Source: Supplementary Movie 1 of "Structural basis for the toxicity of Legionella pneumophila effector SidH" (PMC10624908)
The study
The authors determine the structure of SidH, a large protein that the bacterium secretes into host cells, and test how normal and mutated versions affect human cells and infection of amoebae. For the live imaging, HEK293T cells were plated in 384-well plates and filmed in an IncuCyte S3.

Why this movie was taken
It is the non-transfected control, with no SidH plasmid, for companion movies of cells transfected with normal SidH or a SidH mutant. It is a single panel of one field, with phase contrast in grey and the GFP fluorescence channel in green. These cells were given no GFP construct, so green here should not be read as SidH expression; the paper does not explain the green seen in this control. By the methods, imaging began after 24 h of incubation, with images every 2 h for 48 to 72 h. The printed clock runs from 0 d to 3 d; the exact interval between movie frames is not stated. Scale bar 400 µm; field 1.75 x 1.29 mm.

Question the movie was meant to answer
How do the number, shape and coverage of untreated cells change, if at all, over the recording?

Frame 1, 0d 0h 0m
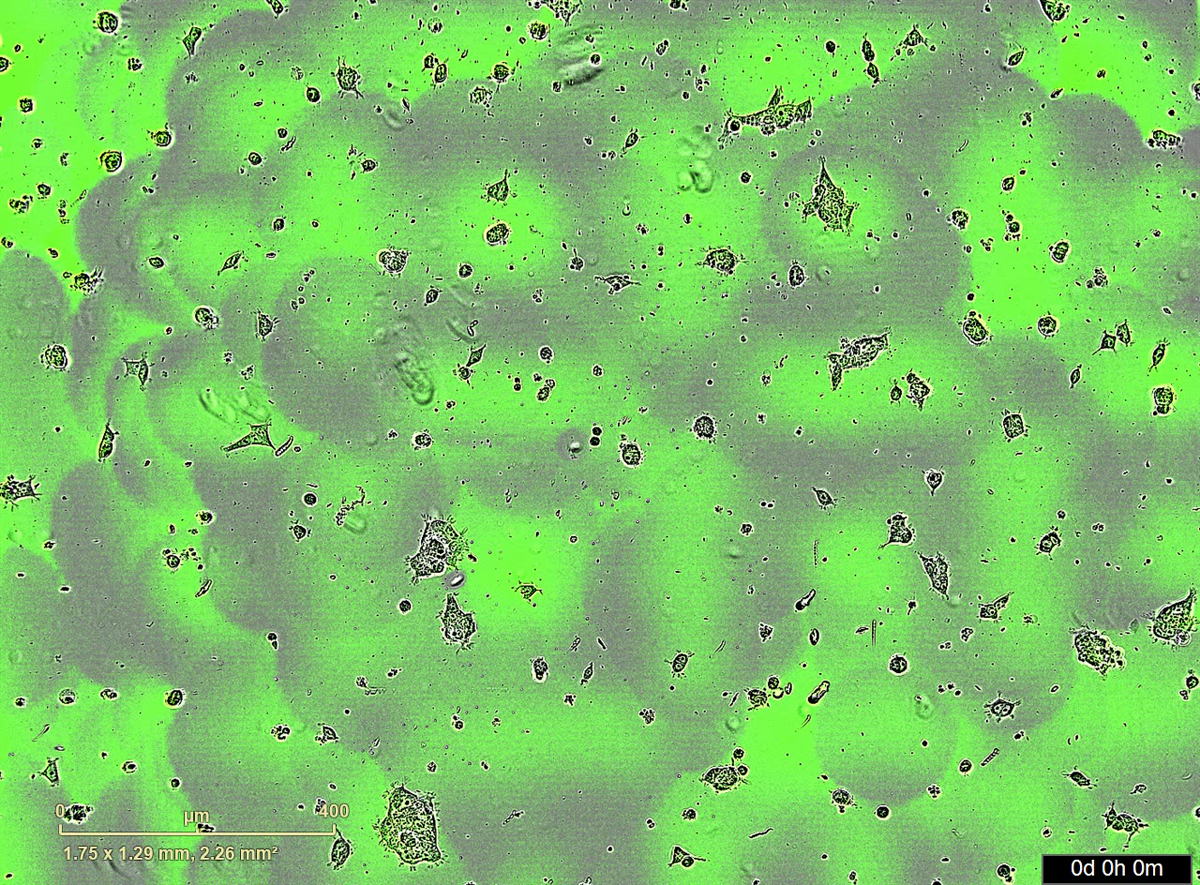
The system is a sparse culture of HEK293T cells, an adherent human embryonic kidney line, carrying no SidH plasmid. Such cells hold to the substrate through integrin adhesions, spread by actin-driven protrusion and join neighbours at contacts rich in N-cadherin (PMC5936767). In healthy culture they divide roughly once a day, rounding up for mitosis and then respreading, so that islands grow and merge toward a monolayer. This control tests whether they can do that here without SidH, a large Legionella effector; the companion movies then ask what the normal or mutated protein does to that baseline.

At clock zero, about a day into incubation by the methods, the cells cover only about 5 to 7% of the substrate. Many are single and compact or rounded; these could be weakly attached, mitotic or dying, and one frame cannot separate those states. Others have clearly adhered, becoming spindle-shaped or angular with fine spiky protrusions, probably filopodia or retraction fibres. A few islands of tightly apposed cells, the largest about 100 by 125 µm, have formed by division or aggregation. Small particles between them are probably debris from dead cells, at least in part. The fluorescence forms broad patches that ignore cell outlines, so it reads as background rather than expression. There is ample free surface for growth.

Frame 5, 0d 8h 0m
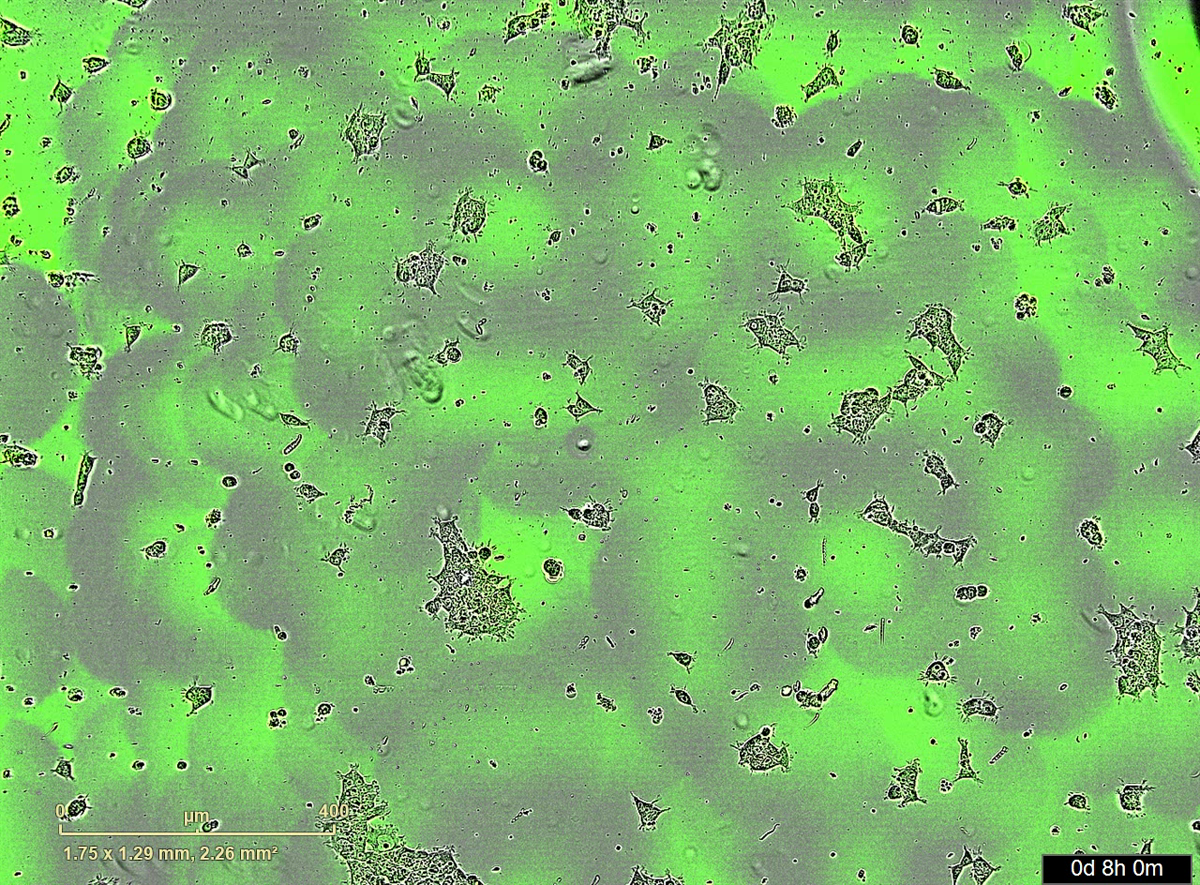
The cells are now attaching, spreading and gathering into islands, and their coverage rises about one and a half times. Many that were compact at clock zero are flat and angular with several pointed protrusions, as expected if actin-driven extension and new integrin adhesions outpace contraction. So much of the earlier rounding was reversible, not death. On the right, one rounded cell spread into a spiky patch within about two hours and became a small angular group, while a close neighbour became a cluster of round beads. That cluster drifted roughly 50 µm by 4 h, then stayed put and never respread, suggesting apoptotic fragmentation. Some death therefore continues without SidH.

Islands also gain members by contact. In the centre-left, two neighbouring groups joined early into one larger island, and on the right three separate groups drew into a near-continuous chain; the contacts are visible, but not whether cadherin junctions hold them. The large island at the lower edge nearly doubled in visible area within about four hours before running out of the field. Eight hours is only about a third of a typical HEK293T cycle, so spreading probably explains much of the gain in coverage, with division contributing; merging alone adds none.

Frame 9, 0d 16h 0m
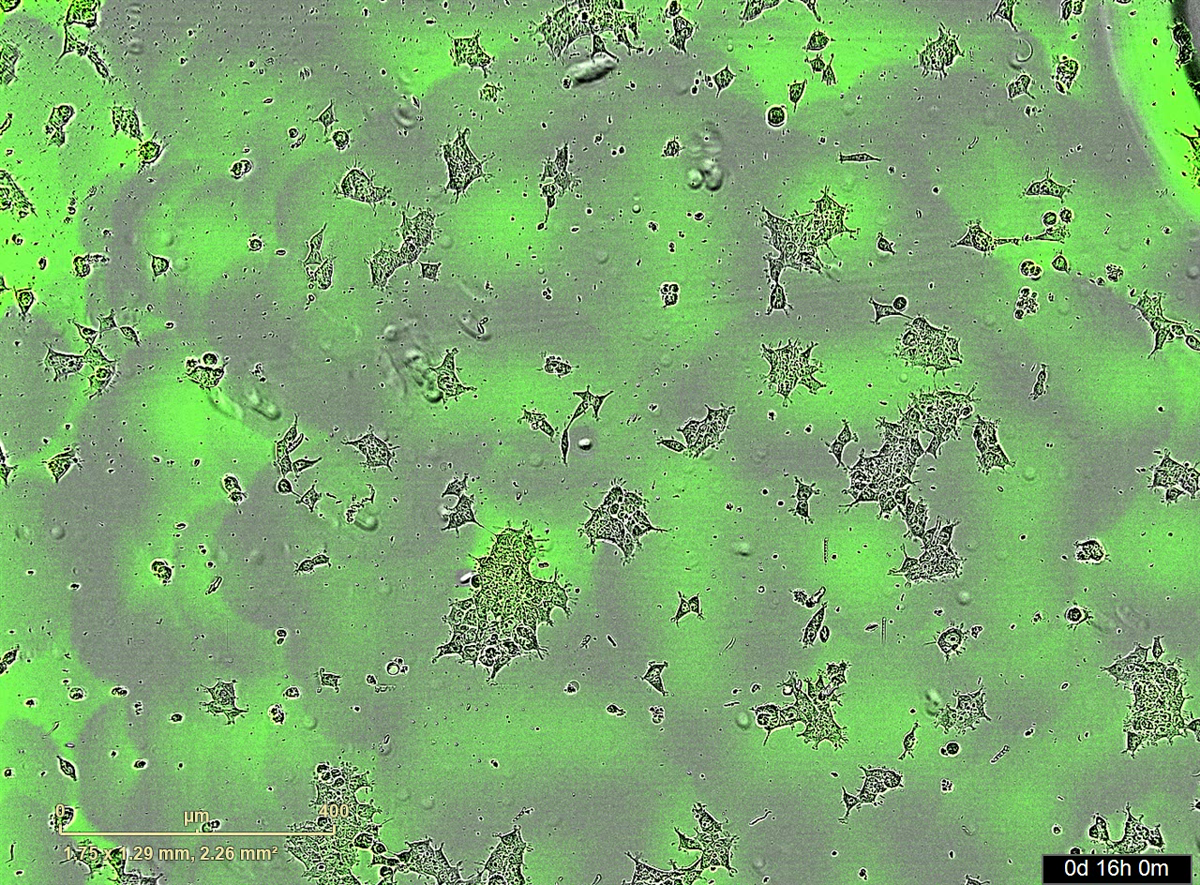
The cells are enlarging their islands, though contacts between them prove changeable. On the right, the three-group chain came apart within two hours. The two lower groups then rejoined and, by 14 h, fused with the neighbouring chain below into one broad island, while the upper island touched again but pulled away. Protrusion probably makes first contact, and lasting cohesion needs cadherin junctions strong enough to resist each group's contractile pull.

Islands near the centre also broadened, still bristling with protrusions along their free edges. Coverage again rises by nearly half, to about 14%. Fusion moves existing cells together, so it cannot alone explain this; spreading and division probably both contribute. At the upper right, one isolated spindle-shaped cell rounded by 10 h, respread by 12 h and by 14 to 16 h was a broader polygonal patch that looks like more than one cell. That sequence fits a division, although cleavage itself falls between the two-hourly images.

The beaded cluster on the right never respread, strengthening the case for cell death. Most substrate remains free, so crowding is not yet limiting growth.

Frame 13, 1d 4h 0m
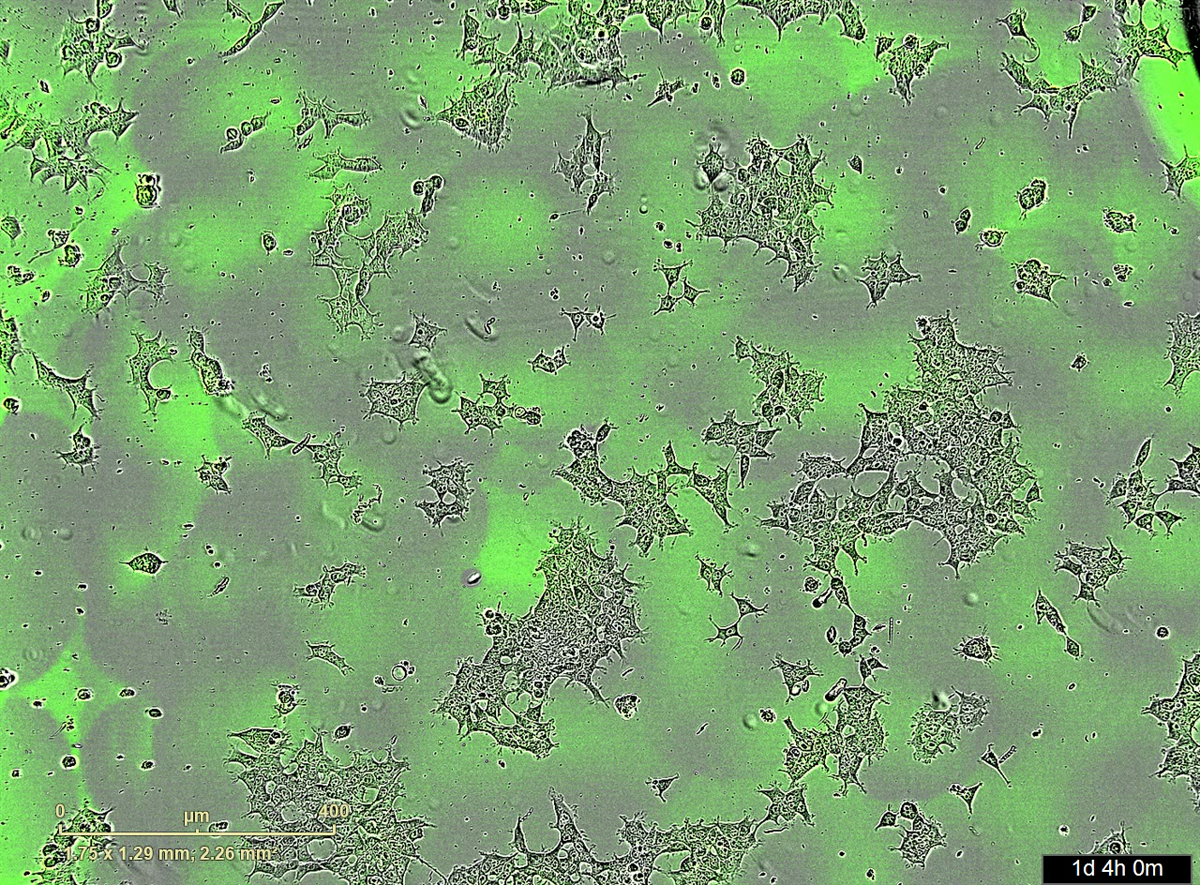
The islands are growing, fusing and also moving as cohesive groups. Over twelve hours coverage rises from about 14% to 25%. On the right, the upper island that had pulled away and another neighbour join the fused island by 1d 0h, making it the largest sheet, while openings form within it. The cells in that part of the field cover about twice the area they did at 16 h without obvious thinning, more than one division a day would supply, so division, spreading and arrival of neighbours probably all contribute. One lone spread cell on the left became a tight rounded pair within two hours, probably a division, but the daughters cannot be followed confidently across the next six-hour gap.

The central island doubles its area unevenly: it advances about 100 µm away from a stationary particle and toward the lower edge, while its upper end beside the particle withdraws. Growth combined with collective migration would explain this. The fluorescent patch stayed behind, further evidence that it is background.

Cohesion remains tension-limited: in the upper left, separate groups fused into a thin sheet by 1d 0h, then opened into holes and narrow arms by 1d 4h, probably as contractility outpulled junctions or adhesions. Ample free substrate remains.

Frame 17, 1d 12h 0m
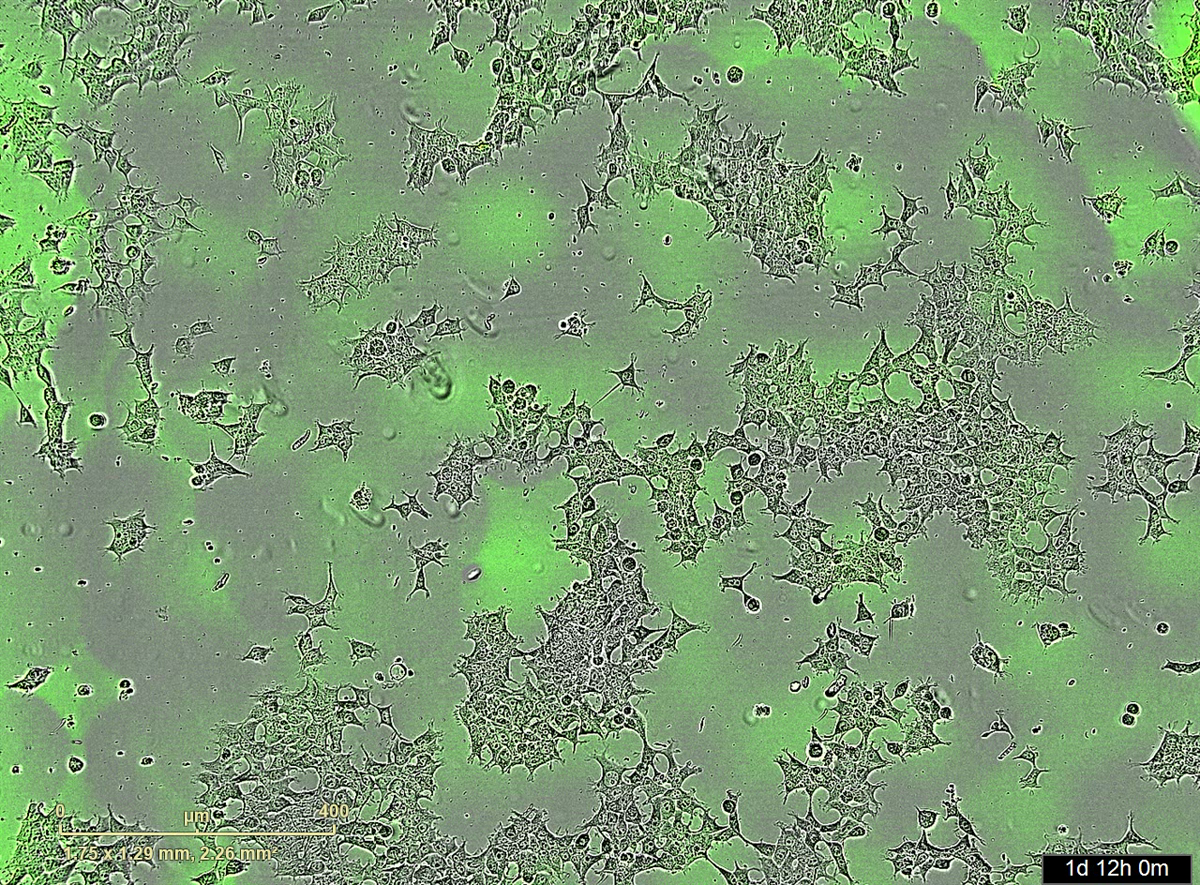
The HEK293T culture is changing from separate islands into a connected network as islands grow and bridge gaps. The central island touched the group above it by 1d 6h, and that group had joined the right-hand sheet by 1d 10h, so cells now span much of the middle of the field. The right sheet also extended thin outgrowths, consistent with protrusion-driven spreading into free substrate.

Coverage rises to more than a third of the field without obvious thinning of the dense regions, and more smooth round cells sit within the islands; many are probably mitotic, so division is probably a major contributor. A lone cell or small group at the lower left compacted, then respread as a larger, many-pointed patch, as expected after division, though no cleavage is visible.

In the upper left, the perforated sheet was stretched to a thin strand by 1d 8h and split by 1d 10h: its top joined the group above, its middle closed its holes, and its lower part probably joined the neighbouring island. On the left, an elongated group drew into a thick, knobbly clump by 1d 6h, put out short protrusions by 1d 10h and reached a spread neighbour by 1d 12h, still thick. Its compaction was therefore not a sign of immediate death.

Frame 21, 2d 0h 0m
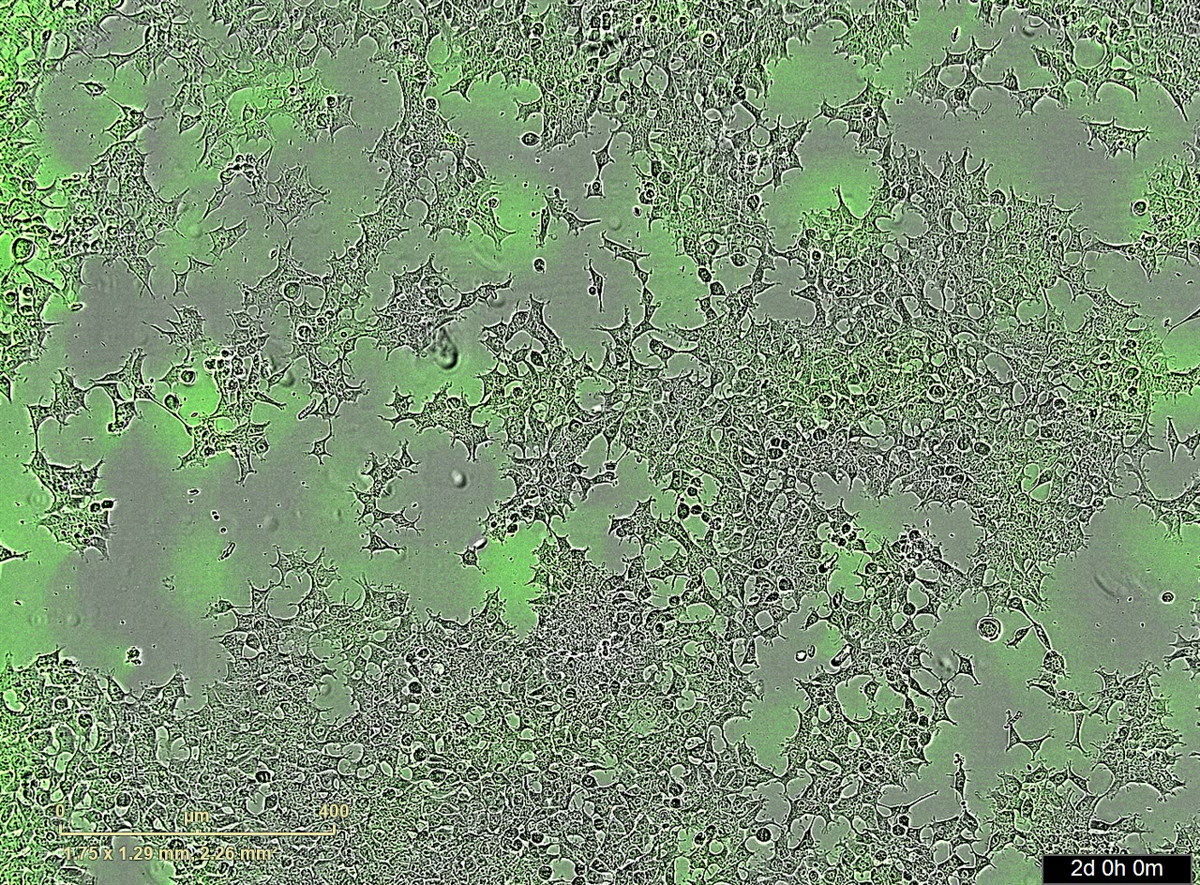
The HEK293T culture is passing from a partial network to one connected sheet, as islands fill the gaps between their bridges; nearly all covered area is now joined, although about a third of the substrate is still bare. The central island joins cells below it by about 1d 16h, and by 2d 0h a densely populated layer spans the lower field and reaches the right-hand sheet. Coverage has risen about 1.75-fold, to roughly 65%, without the dense areas visibly thinning, so proliferation, rather than spreading alone, probably drives most of the gain. Many smooth, round cells within the layer fit continuing mitosis, though some may be loosely attached or dying.

The upper-left cells lag behind and remain mechanically unsettled. There, one thin island opened a large gap by 1d 18h and was smaller and fragmented by 2d 0h, while its neighbour bridged to the group above. Contractile tension probably still separates sparse cells, whereas crowding favours lasting junctions elsewhere. On the left, a chain of rounded cells conspicuous at 1d 18h was no longer recognisable six hours later; respreading, movement or detachment could explain this. Spiky free edges show that protrusion continues where substrate remains.

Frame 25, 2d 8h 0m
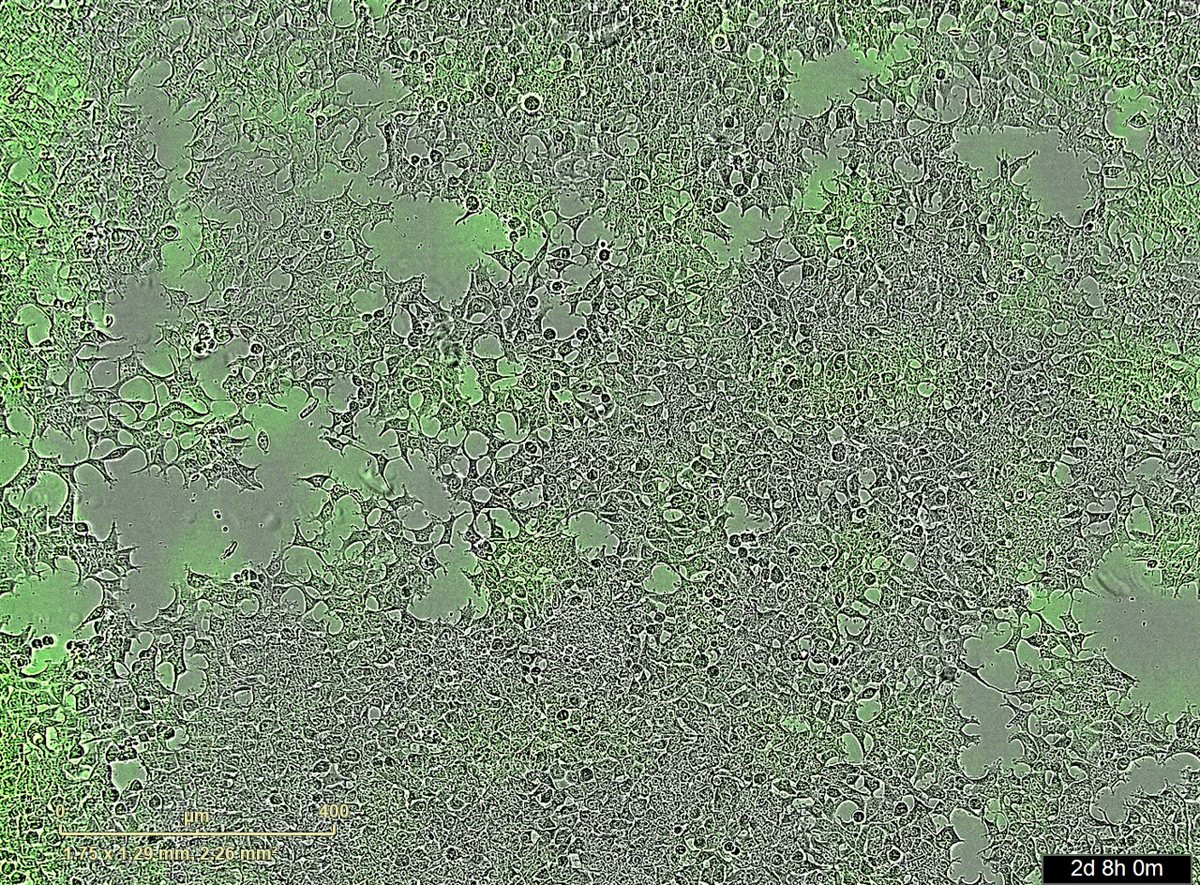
The HEK293T culture is now closing into a near-confluent sheet, leaving scattered gaps enclosed or nearly enclosed by cells. The upper-left cells, which had lagged, catch up: by 2d 6h the thin islands there have broadened and joined. In the sparse left-centre, separate groups extend toward each other and form a perforated mesh by 2d 8h, while the lower sheet advances into the same gap. Around many small holes the cell edges form smooth inward curves, as expected when contractile actin pulls between fixed adhesions.

Coverage grows by about a third, to some 85%. A 24 h cycle would raise cell number by about a quarter in eight hours, so division could supply most of this, with spreading and movement carrying cells into the gaps. Closure is not uniform: left of the upper centre, cells vacate ground they held at 2d 0h, leaving a rounded gap, probably through contraction.

A bright, beaded cluster in the left-centre persists while its neighbours flatten, so it is probably dying or loosely attached. Such losses remain minor against growth.

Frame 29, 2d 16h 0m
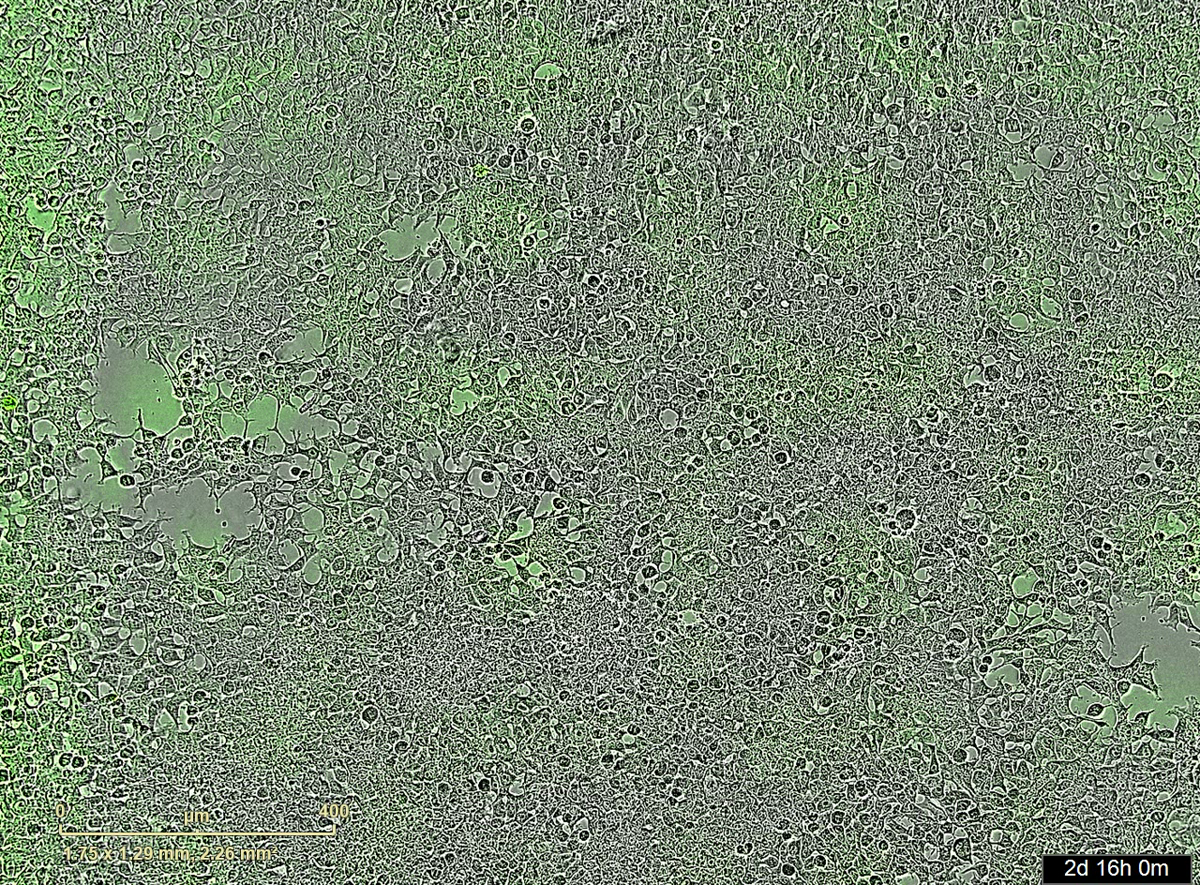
The HEK293T culture has nearly completed its monolayer, at about 95% coverage, as cells close gaps from several sides. The upper-right gaps seal in turn, almost completely, between about 2d 12h and 2d 16h. The smaller lower-right openings largely fill, and the gap cells had vacated left of the upper centre shrinks to a remnant. A gap at the lower-right edge also narrows but stays the largest opening left, well over 100 µm across. In the left-centre, the lower sheet advances while cells bridge across, dividing the gap that was largest at 2d 8h. Protrusion probably moves the edges, with division supplying cells, since the sheet behind stays dense.

Sparse cells still lose ground to tension: part of the left-centre mesh draws back and its holes merge into one rounded gap, probably because contractility outpulled thin junctions or adhesions.

Many round cells in the sheet are probably mitotic, but a large one near the top stays round for all eight hours. Mitosis usually takes about an hour, so it is more likely arrested, dying or loosely attached. The beaded cluster also persists. Growth without SidH still far outweighs such losses; the last gaps are still closing.

